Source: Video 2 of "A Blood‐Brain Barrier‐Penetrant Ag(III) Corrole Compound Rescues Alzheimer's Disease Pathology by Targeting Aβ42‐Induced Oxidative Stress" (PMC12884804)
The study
The authors make a silver(III) corrole carrying a morpholino group, compare it with a version lacking that group, and test both on cultured rat brain cells exposed to Aβ42 oligomers. They also test the morpholino compound in mice.

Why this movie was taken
It is one of four live calcium recordings, one per condition: control, Aβ42 alone, and Aβ42 with each compound. This one is Aβ42 alone, with no compound. The cells are primary cortical neuron-astrocyte cultures from newborn Sprague-Dawley rats, used at day 11-12 and loaded with the calcium dye Fluo-4 AM (fluorescence rises with calcium). Single panel, widefield fluorescence, shown in false colour from dark purple (dim) to yellow (bright); no colour key is given. Recorded for about 2 min at 33 frames per second; the printed clock appears to be minutes:seconds. Many file frames are repeats. Scale bar 100 µm.

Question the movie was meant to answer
What calcium activity do neurons in an Aβ42-treated culture show over two minutes, in which cells, and with what timing?

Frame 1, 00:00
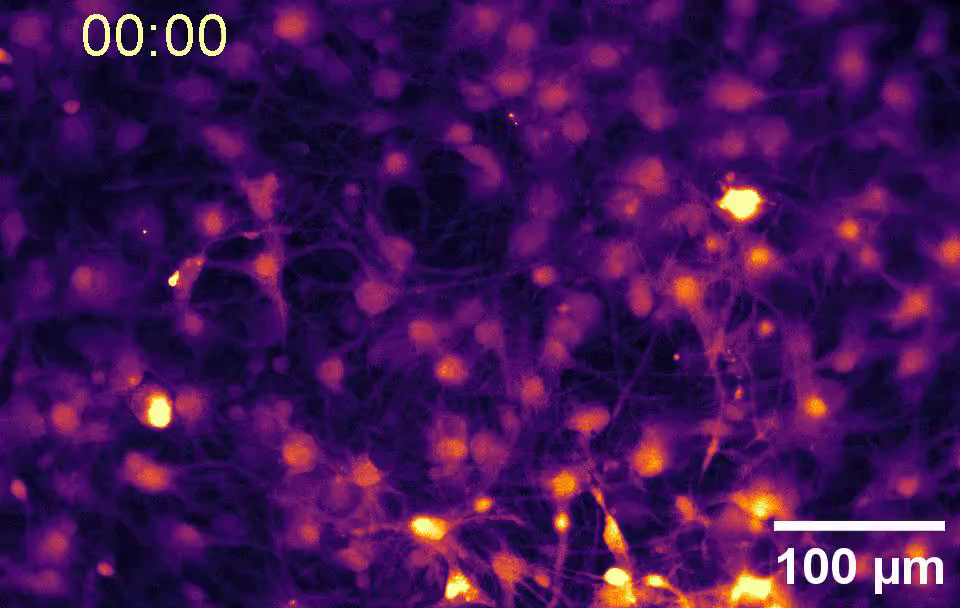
This culture is a small cortical network rebuilt in a dish: neurons with compact cell bodies and thin neurites, growing among astrocytes. By days 11-12, cortical cultures of this kind usually have working synapses. When a neuron fires, voltage-gated calcium channels and NMDA receptors admit calcium, Fluo-4 brightens within a fraction of a second, and pumps and exchangers then clear the calcium over about a second or more. Linked neurons often fire in shared bursts, whereas astrocytes typically give slower calcium waves released from internal stores. In other work, Aβ42 oligomers disturb glutamate signalling and calcium handling, producing hyperactivity or synaptic silencing depending on dose and exposure. The recording tests which pattern appears here.

At the start, most cell bodies hold a low to moderate signal, and fine processes still link many of them, so much of the network looks structurally intact. A few cells are far brighter, including a compact one beside dimmer neighbours and a cluster with bright processes at one edge. They could be caught mid-transient, chronically calcium-overloaded by failing membranes or pumps, or simply dye-rich. Fluo-4 brightness also depends on dye load and cell thickness, so one frame cannot separate these; a transient should decay within seconds, while overload should persist. Aβ42's effect cannot be judged without the control recording.

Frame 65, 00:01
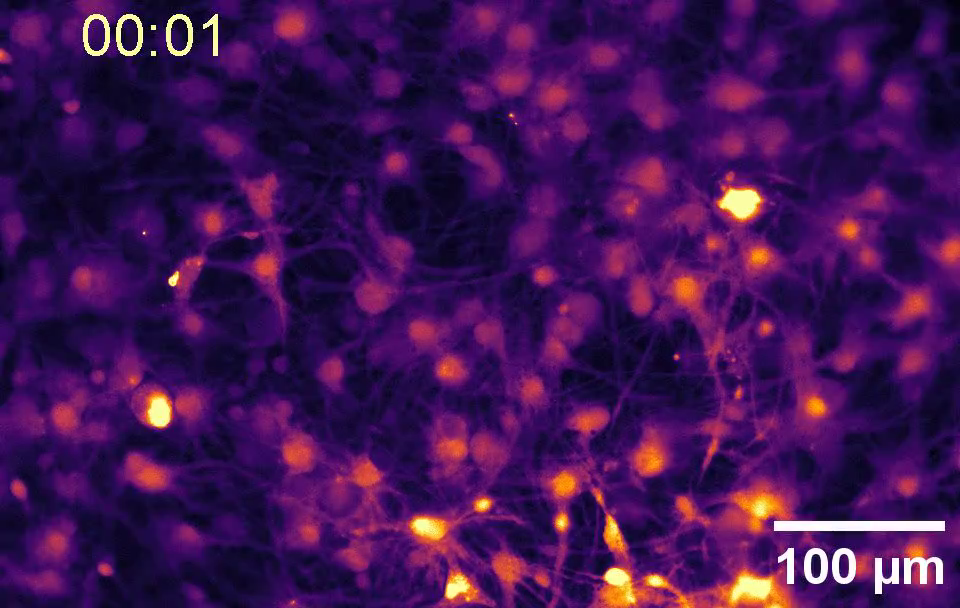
The network is quiet over this first second or so: no cell body or neurite visibly gains or loses Fluo-4 signal, so no neuron shows a detectable calcium transient and no shared burst crosses the culture. Single action potentials could still be occurring, since one spike admits little calcium and may be lost in widefield haze. Cortical cultures commonly pause for several seconds between bursts, so this silence alone does not show that Aβ42 has suppressed firing.

The brightest cells, including the compact one and the cluster at the edge, hold their signal. That weakens the idea that they were caught in a brief, spike-driven transient and leaves sustained high calcium or heavy dye loading more likely. A slow astrocyte-type rise, or a prolonged neuronal one, is not excluded after so short a time, and the brightest cells appear saturated, which could hide small fluctuations.

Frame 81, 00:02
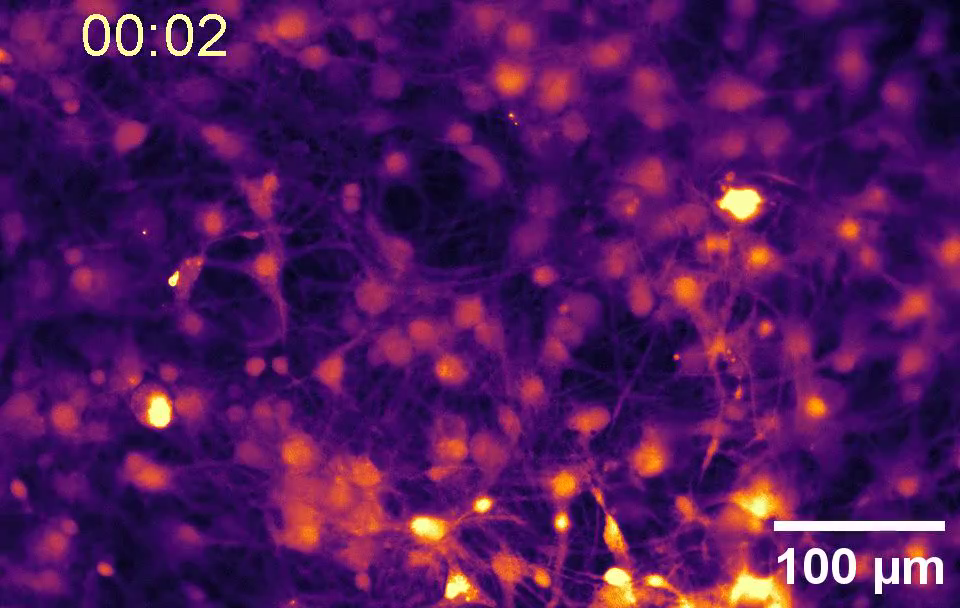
The network has fired a shared burst: within about a second, scattered cell bodies several hundred micrometres apart brighten together, including a small round pair that was barely visible before, and the fine neurite mesh brightens faintly too. Such near-simultaneous, distant rises fit neurons recruited through excitatory synapses, probably glutamatergic, with spikes opening voltage-gated calcium channels and NMDA receptors. The earlier silence was therefore a pause, and Aβ42 has not abolished coordinated activity here. Whether it has altered burst rate or size needs the control.

Recruitment is partial. Many moderately bright cells barely change, as do the brightest ones, which may be overloaded, dye-rich or simply saturated.

The strongest rise fills a broad patch around and between neighbouring cell bodies, starting faintly and then building with the other cells. It is probably clumped neurons and their processes; a flat astrocyte is possible, though astrocytes usually respond more slowly. Its decay should help separate these.

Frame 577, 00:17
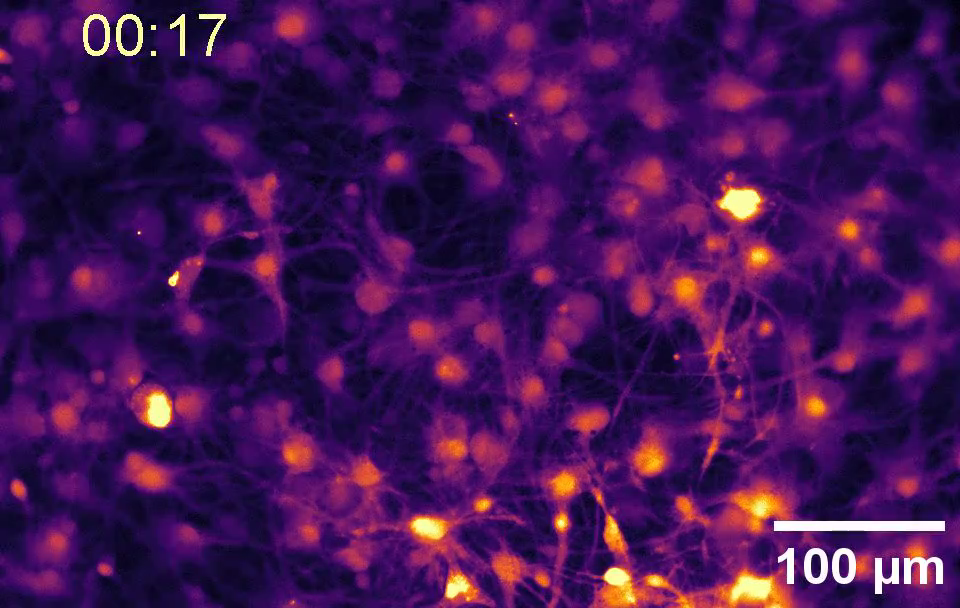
The network's shared burst has peaked and is being cleared at different rates in different neurons. Recruited cells were brightest at about 4 s and clearly dimmer by 7 s. The small round pair had lost about three quarters of its rise by 9 s, but a pyramidal-shaped neuron still kept nearly half of its own, so it fires for longer or clears calcium more slowly. Even the faster decay is long for a single spike. Both cells go on fading to near baseline by 17 s and no second burst appears, probably because depressed synapses and after-hyperpolarisation hold the network silent.

The broad patch resolved into separate bright cell bodies as its diffuse signal fell, then lost most of its glow. This supports clumped neurons, with thin processes probably clearing calcium before the larger somata, though an underlying astrocyte remains possible.

The brightest cells have now held their signal for 17 s, so a brief spike-driven transient no longer explains them; overload or heavy dye loading does. Most other cells showed no burst response, so participation was selective. About a fifth of cells have instead crept upward, such as a soma beside the brightest irregular cell, a slower change that spike-driven bursts do not explain.

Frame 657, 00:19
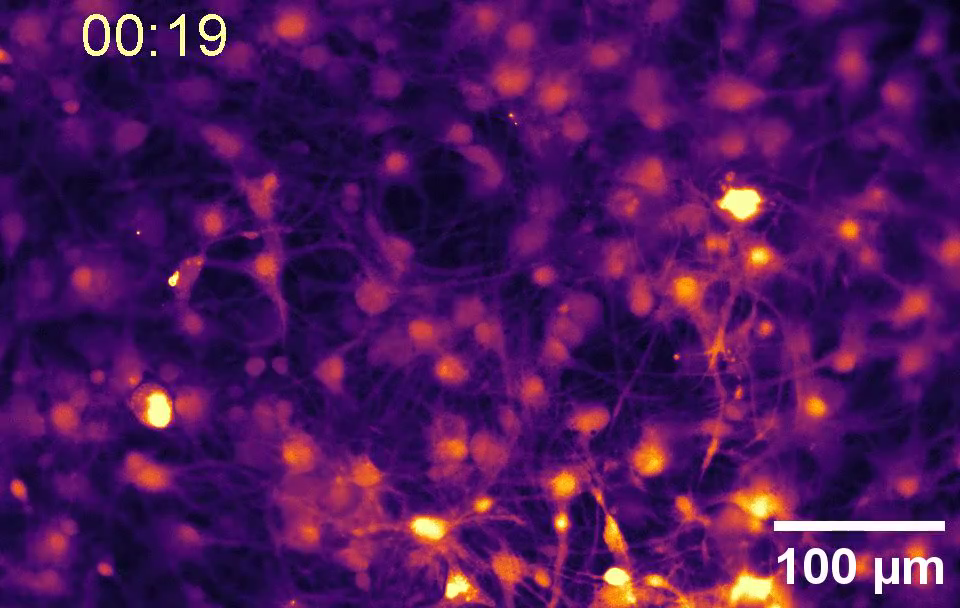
The network has fired a second shared burst, about 18 s after the first began. Neurons stayed quiet until late in the interval, then within roughly half a second the small round pair, the pyramidal-shaped neuron and scattered cell bodies farther off brightened together. The same pair and pyramidal-shaped neuron joined both bursts, which points to a stable, synaptically linked subset rather than chance firing. During the pause, synapses probably refilled their vesicles and after-hyperpolarisation faded, until recurrent excitation could ignite the network again. One interval does not establish a regular rhythm.

The same broad patch of clumped cells also rises, in step with the neurons. That abrupt, shared onset favours calcium entry into densely packed somata and neurites over an astrocyte wave, though a fast astrocyte response remains possible.

The brightest cells and many moderate ones, including a neuron with long branching processes, again barely change, so recruitment remains selective. Only the onset is visible so far.

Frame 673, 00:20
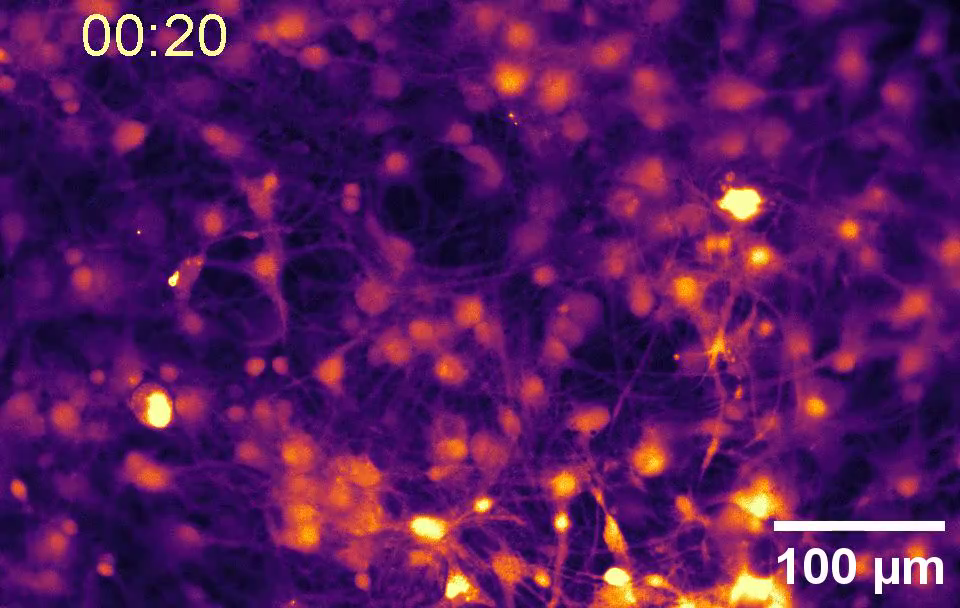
The second shared burst is building towards its peak. In well under a second, the small round pair, the pyramidal-shaped neuron and a group of cell bodies between it and the middle of the field climb together, as do neurons several hundred micrometres away. No front sweeps from one side to the other, which fits fast synaptic recruitment; astrocyte waves in other cultures travel only tens of micrometres per second. The steady climb probably reflects calcium from successive spikes adding up faster than pumps and exchangers remove it.

The clumped patch shows the largest rise, in step with the distant neurons, and several somata now stand out within its diffuse glow. This strengthens the case for packed neurons and neurites, although a fast-responding astrocyte beneath them is not excluded.

The brightest cells and the neuron with long branching processes still barely change, so recruitment remains partial, though saturation could mask small rises in the brightest cells.

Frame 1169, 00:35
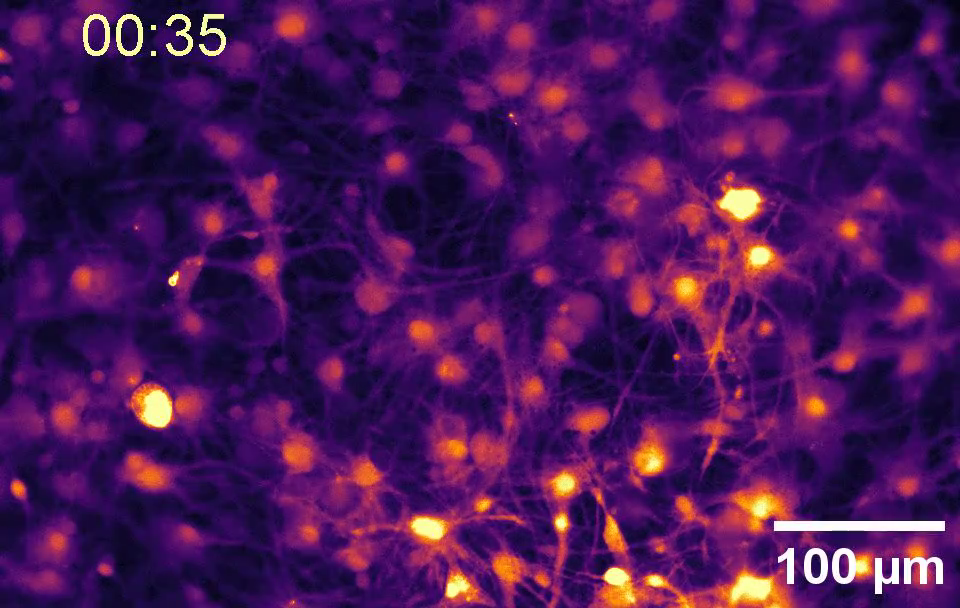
The network has ended its second shared burst and returned to rest, while slower calcium rises build in cells that do not burst. The small round pair and the pyramidal-shaped neuron are brightest near 22 s, fall clearly by 25 s and are close to baseline by 30 s. This course resembles the first burst, so the same circuit can reload and discharge again, with pumps, exchangers and store uptake probably clearing calcium as firing stops. No third burst appears by 35 s.

A small elongated soma near the middle begins with the others to within about 0.2 s but climbs more slowly, reaching half its rise about a third of a second late, and then fades later. Slow calcium kinetics or prolonged firing explain that better than late recruitment. The clumped patch again resolves into separate somata as its haze falls, favouring packed neurons over an astrocyte wave.

Meanwhile, somata around the brightest irregular cell, along with their branching processes, gain signal steadily rather than in steps, as does a soma at one corner. In the brightest compact cell, the saturated area grows by about a third. These cells are therefore not constant: slow store release, membrane entry or failing calcium control could each contribute.

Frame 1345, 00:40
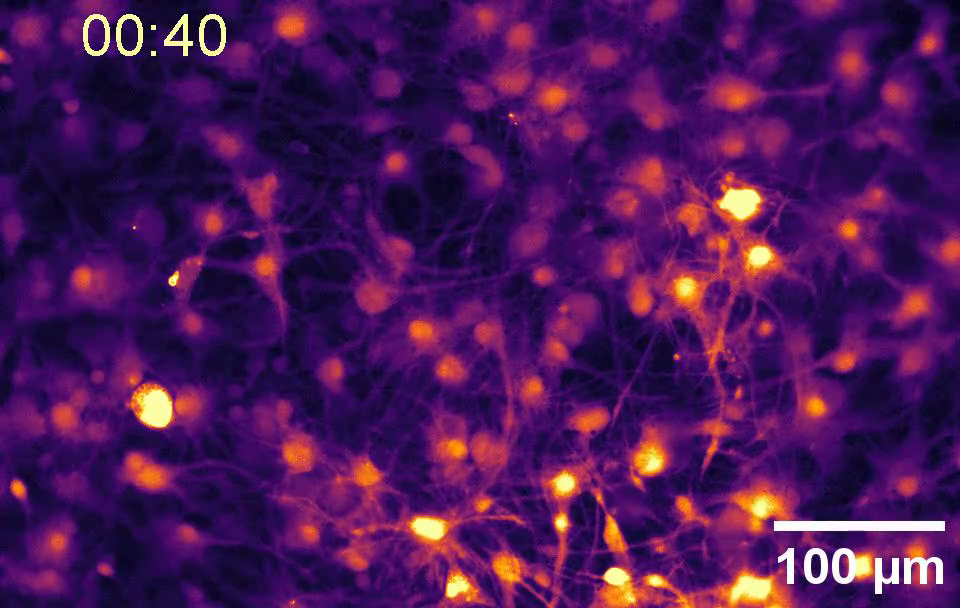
The bursting network stays silent from 35 to 40 s, but calcium keeps climbing in a separate set of cells. The neurons recruited into both bursts remain near baseline, and a shared burst here takes several seconds to rise and decay, so one is unlikely to have been missed. The soma at the corner, a cell beside the brightest irregular cell and a soma just below that one all brighten smoothly, without any burst to drive them. Astrocyte calcium signals are good candidates, though a neuron gaining calcium slowly would look alike.

The network's timing is informative too. The first two bursts began about 18 s apart, but at least 20 s have now passed since the second began, so the network is not keeping a strict rhythm. Bursting of this kind probably depends on chance: once synapses and excitability recover, enough spontaneous spikes must coincide to set off recurrent excitation. Irregular intervals also occur in untreated cultures, so this cannot be credited to Aβ42.

The brightest compact cell does not simply hold its signal: bright dye signal keeps spreading across its round outline, as progressive calcium loading would produce, although saturation exaggerates the spread.

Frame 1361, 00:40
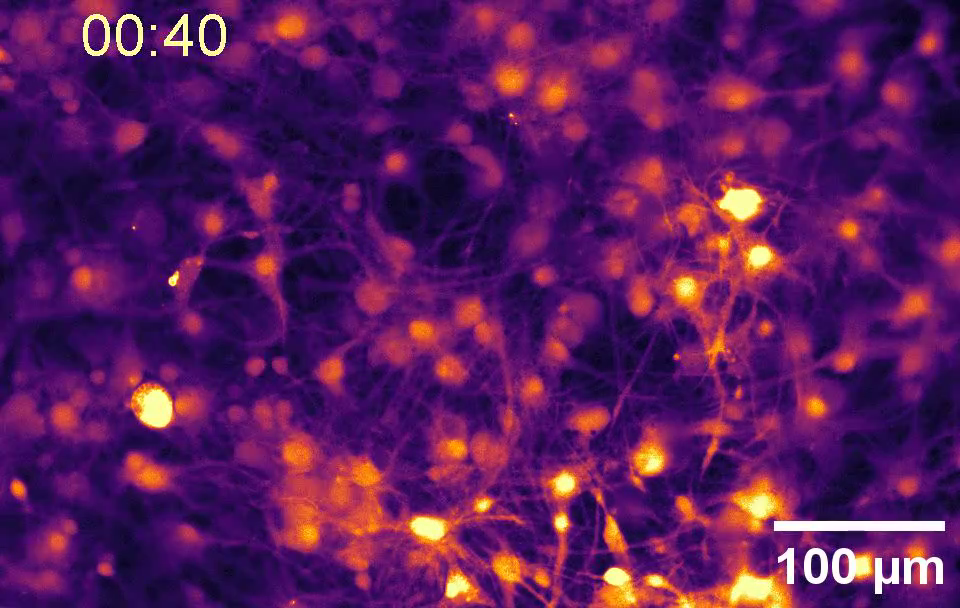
The network has ignited a third shared burst, about 21 s after the second began. Within a fraction of a second the small round pair reappears from near background, the pyramidal-shaped neuron brightens, and somata more than 200 µm away rise with them. Intervals of about 18 and 21 s suggest a loosely paced cycle, probably synapses and excitability recovering until chance spikes restart recurrent excitation. Two intervals cannot show whether Aβ42 alters that pace.

The onset is fast and accelerating: the pair and the clumped patch are already slightly brighter midway, then climb steeply together. No front crosses the culture, as expected if synapses recruit the cells.

The patch again shows one of the largest rises, a fairly even glow around several somata. Its third rise in step with the neurons favours neuronal calcium entry, but the sheet-like glow still allows for a fast-responding astrocyte. The neuron with long branching processes and the brightest, probably saturated, cells show no step, so recruitment remains selective.

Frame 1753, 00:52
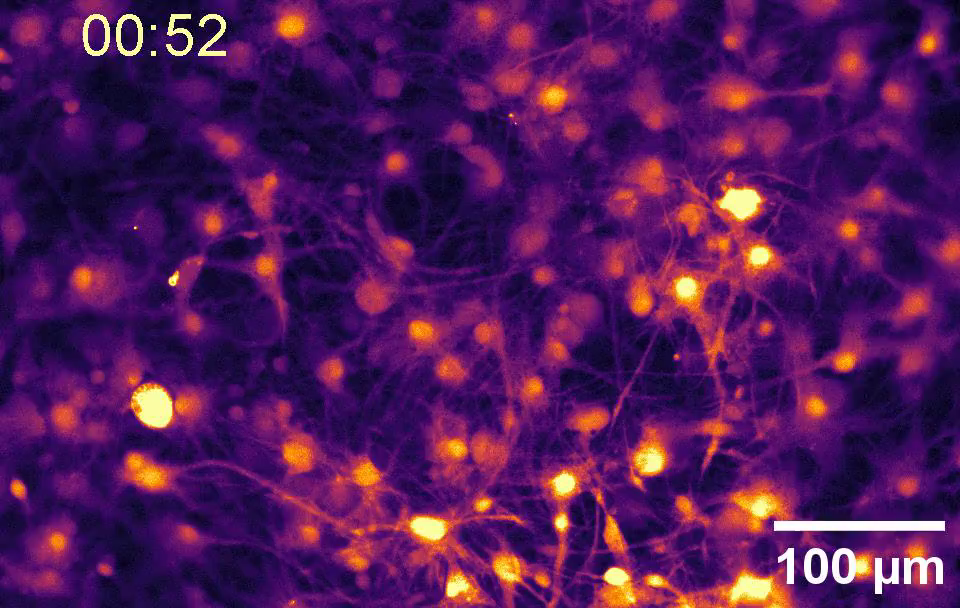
The network has completed its third shared burst and returned to rest, while slow calcium signals spread to more cells. The small round pair and the pyramidal-shaped neuron are brightest near 42 s and clearly dimmer by 46 s. By 52 s the pair has almost vanished, while the pyramidal-shaped neuron is still fading, so cells clear calcium at different rates. No fourth burst appears. The small elongated soma again rises more slowly than its neighbours and is still bright at 44 s; this repeat makes cell-specific kinetics likelier than chance.

In the clumped patch, the diffuse glow leads and discrete somata then stand out. Thin processes, with more membrane per volume, probably fill and empty faster than cell bodies.

A long process running from the elongated cell below the brightest compact one towards the patch becomes distinct between about 44 and 52 s. It was barely visible before the burst, when no haze covered it, so it has gained calcium, and its own soma is brightening gently as well. The corner soma peaks near 48 s and turns down, whereas a soma on the same side begins to rise. Such slow, staggered, reversible rises fit astrocytes, though slowly clearing neurons remain possible. Bright signal now fills most of the compact cell's outline.

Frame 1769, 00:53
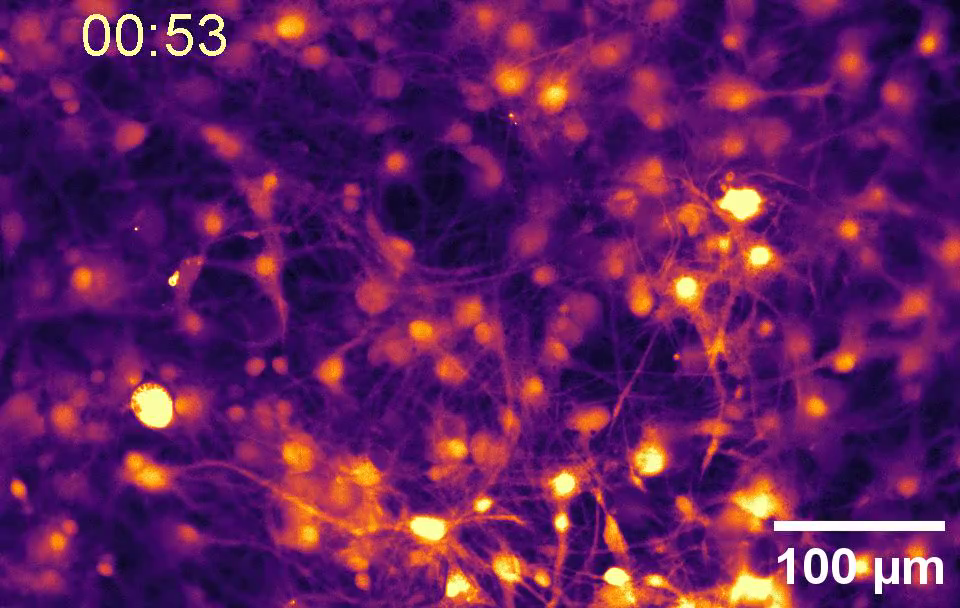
The network has ignited a fourth shared burst only about 12 s after the third began. The onset intervals are now roughly 18, 21 and 12 s, so my "loosely paced cycle" overstated the regularity. This circuit can evidently recover enough to discharge within 12 s, so the longer silences probably included waiting for chance spikes to coincide, beyond synaptic recovery itself. In other cortical cultures, intervals between network events fit random ignition after a refractory period (PMC3795681, with inhibition blocked). If recovery was less complete this time, the burst may prove smaller or shorter; only its onset is visible so far.

The same subset is recruited: the small round pair returns from near background and the pyramidal-shaped neuron brightens, along with several middle-field somata and others over 150 µm away. The pair and clumped patch rise faintly first, then most cells climb steeply within about a quarter second, without a travelling front. That fits recurrent synaptic excitation.

The patch again leads with diffuse glow, consistent with neurites filling before somata, though an astrocyte contribution remains possible. The brightest, probably saturated, cells barely change.

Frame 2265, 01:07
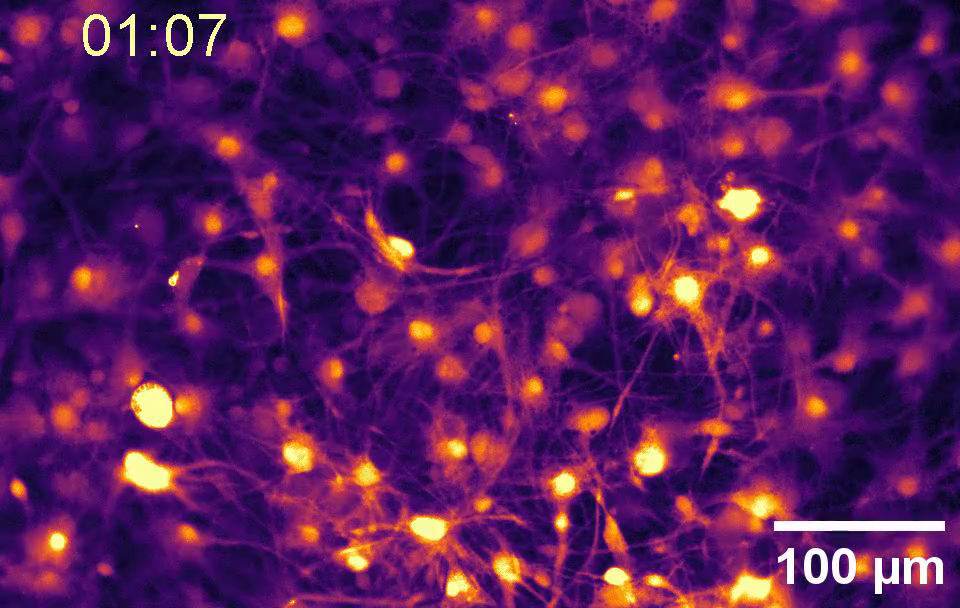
The fourth shared burst ends while the strongest slow calcium rises so far take over. The small round pair is bright at 55 s, dimmer by 57 s and near baseline by 60 s, whereas the pyramidal-shaped neuron levels off above its earlier rest. Recruited neurons gained nearly a fifth less signal than in the third burst, and the burst was slightly shorter. Incomplete synaptic recovery after only 12 s predicts that, although a raised baseline could also compress the rise. No fifth burst is evident by 67 s.

Meanwhile, a few scattered cells climb over about 10 s. A spindle-shaped cell with curved processes climbs steeply from about 58 s through its soma and branches and stays high at 67 s. The elongated cell below the brightest compact one, already creeping up before this burst, rises to saturation, and a soma near the lower edge follows a few seconds later. The corner soma, by contrast, goes on recovering. Because these cells rise as the neurons fall, synaptic burst drive alone does not explain them. Astrocytes are good candidates: glutamate could activate mGluR5 and empty internal stores, or Aβ42 oligomers could let calcium in directly, as in cultured astrocytes (PMC4995397). Neurons with failing calcium clearance remain possible, since Fluo-4 does not identify cell type.

